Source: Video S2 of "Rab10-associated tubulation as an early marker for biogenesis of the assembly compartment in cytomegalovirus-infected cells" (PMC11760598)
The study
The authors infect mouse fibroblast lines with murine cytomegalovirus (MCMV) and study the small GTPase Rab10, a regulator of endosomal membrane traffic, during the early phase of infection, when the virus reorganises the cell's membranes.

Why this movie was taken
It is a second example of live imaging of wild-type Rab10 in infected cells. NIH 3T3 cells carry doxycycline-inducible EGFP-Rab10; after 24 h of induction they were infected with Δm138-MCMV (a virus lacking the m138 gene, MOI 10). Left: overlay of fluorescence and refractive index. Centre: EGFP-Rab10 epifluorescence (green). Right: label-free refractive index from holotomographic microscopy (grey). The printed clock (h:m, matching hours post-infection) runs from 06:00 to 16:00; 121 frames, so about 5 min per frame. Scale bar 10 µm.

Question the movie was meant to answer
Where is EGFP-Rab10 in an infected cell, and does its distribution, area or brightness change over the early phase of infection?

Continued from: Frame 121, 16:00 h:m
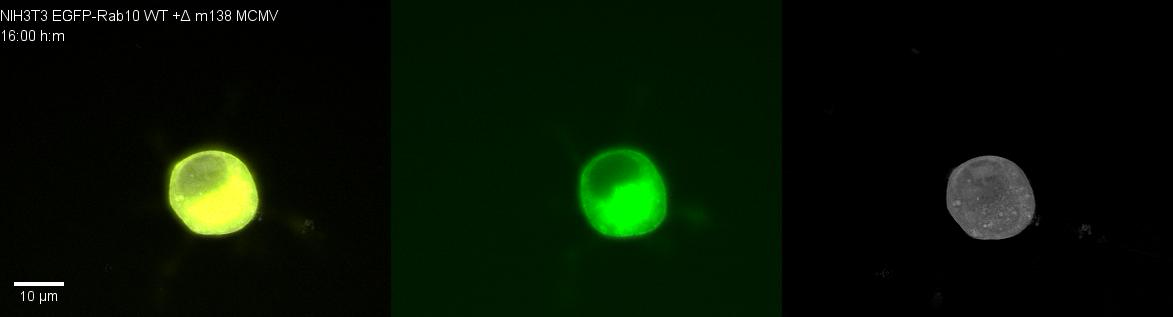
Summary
Rab10 cycles between a cytosolic GDP form and a membrane-bound GTP form that directs endosomal recycling and Golgi-to-surface traffic. In this infected fibroblast, EGFP-Rab10 is excluded from the nucleus and already concentrates along one nuclear flank at 06:00. From 07:00 the pool tightens, loosens and regathers within minutes, yet mostly travels with the nucleus as the cell crawls, releases its upper process (09:35–09:45) and re-anchors as a three-cornered cell (10:35–10:50). Until about 11:00 it brightens more than it spreads. After the lower process is withdrawn, the pool thickens into a broad patch and swings to the nucleus's lower-right flank (11:15–11:45). It widens again by 13:10–14:00, tightens during brief re-spreading (14:20–14:35), then fills most of the cytoplasm on that side as the cell becomes nearly spherical (15:15–16:00). Centrosome-directed transport probably holds these membranes together, while contraction and loss of adhesion drive the shape changes. By 16:00 the pool's area has apparently plateaued.

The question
The movie answers partly. Location is clear: Rab10 is juxtanuclear and one-sided throughout, with weaker signal in the cytoplasm and processes. Area and distribution change too: the region above half of peak signal covers about 60–65 µm² at 07:00 and 09:30, 115 at 11:45, 130 at 13:00 and 175 at 16:00, although the brightest signal is clipped from 11:15 on, which inflates the later areas and hides further brightening. Total Rab10 signal in the field about doubles from 07:00 to 13:00. Rounding alone should not do this, so continued EGFP-Rab10 expression probably contributes, and more membrane-bound Rab10 is not proven. The pool's three- to fourfold contrast with the dim opposite rim early on, and about four- to fivefold after 11:45, supports real clustering. The pattern fits an early assembly compartment: in other work, uninfected fibroblasts show very little juxtanuclear Rab10, while 90% of MCMV-infected cells have an expanded Rab10 aggregate by 16 hours (PMC7516400). One cell, without an uninfected control or a viral or organelle marker, still cannot assign it to infection.

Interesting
1. Pool width follows cell shape: it shrinks with re-spreading at 14:20–14:35 and widens with rounding by 15:10. Rounding may help gather endosomes, or merely stack them in depth. It is probably not required: in the study's companion cell (Video S1) the pool brightens and enlarges while the cell stays elongated, and some pre-assembly features form with a virus lacking the rounding genes (PMC11853475). Confocal volumes, a volume marker and cells confined on micropatterns would separate these.

2. The pool's nuclear border becomes slightly concave by 14:00, straightens by 14:20 and is nearly straight at 15:10, but the refractive-index nucleus shows no matching notch at 14:00 and lies partly beneath Rab10 signal. Overlap in projection is therefore more likely than a dented nucleus. Confidence is moderate; three-dimensional lamin imaging, with and without microtubule or myosin inhibition, would test it.

3. The Rab10 domain has no consistent refractive-index counterpart, in brightness or texture, even at 13:00 and 16:00, and most of the coarsest granules lie outside it or at its margin. It may be loosely packed tubules and vesicles rather than a dense body. Confidence is moderate; correlative electron microscopy plus lipid-droplet and recycling-endosome markers would identify both.

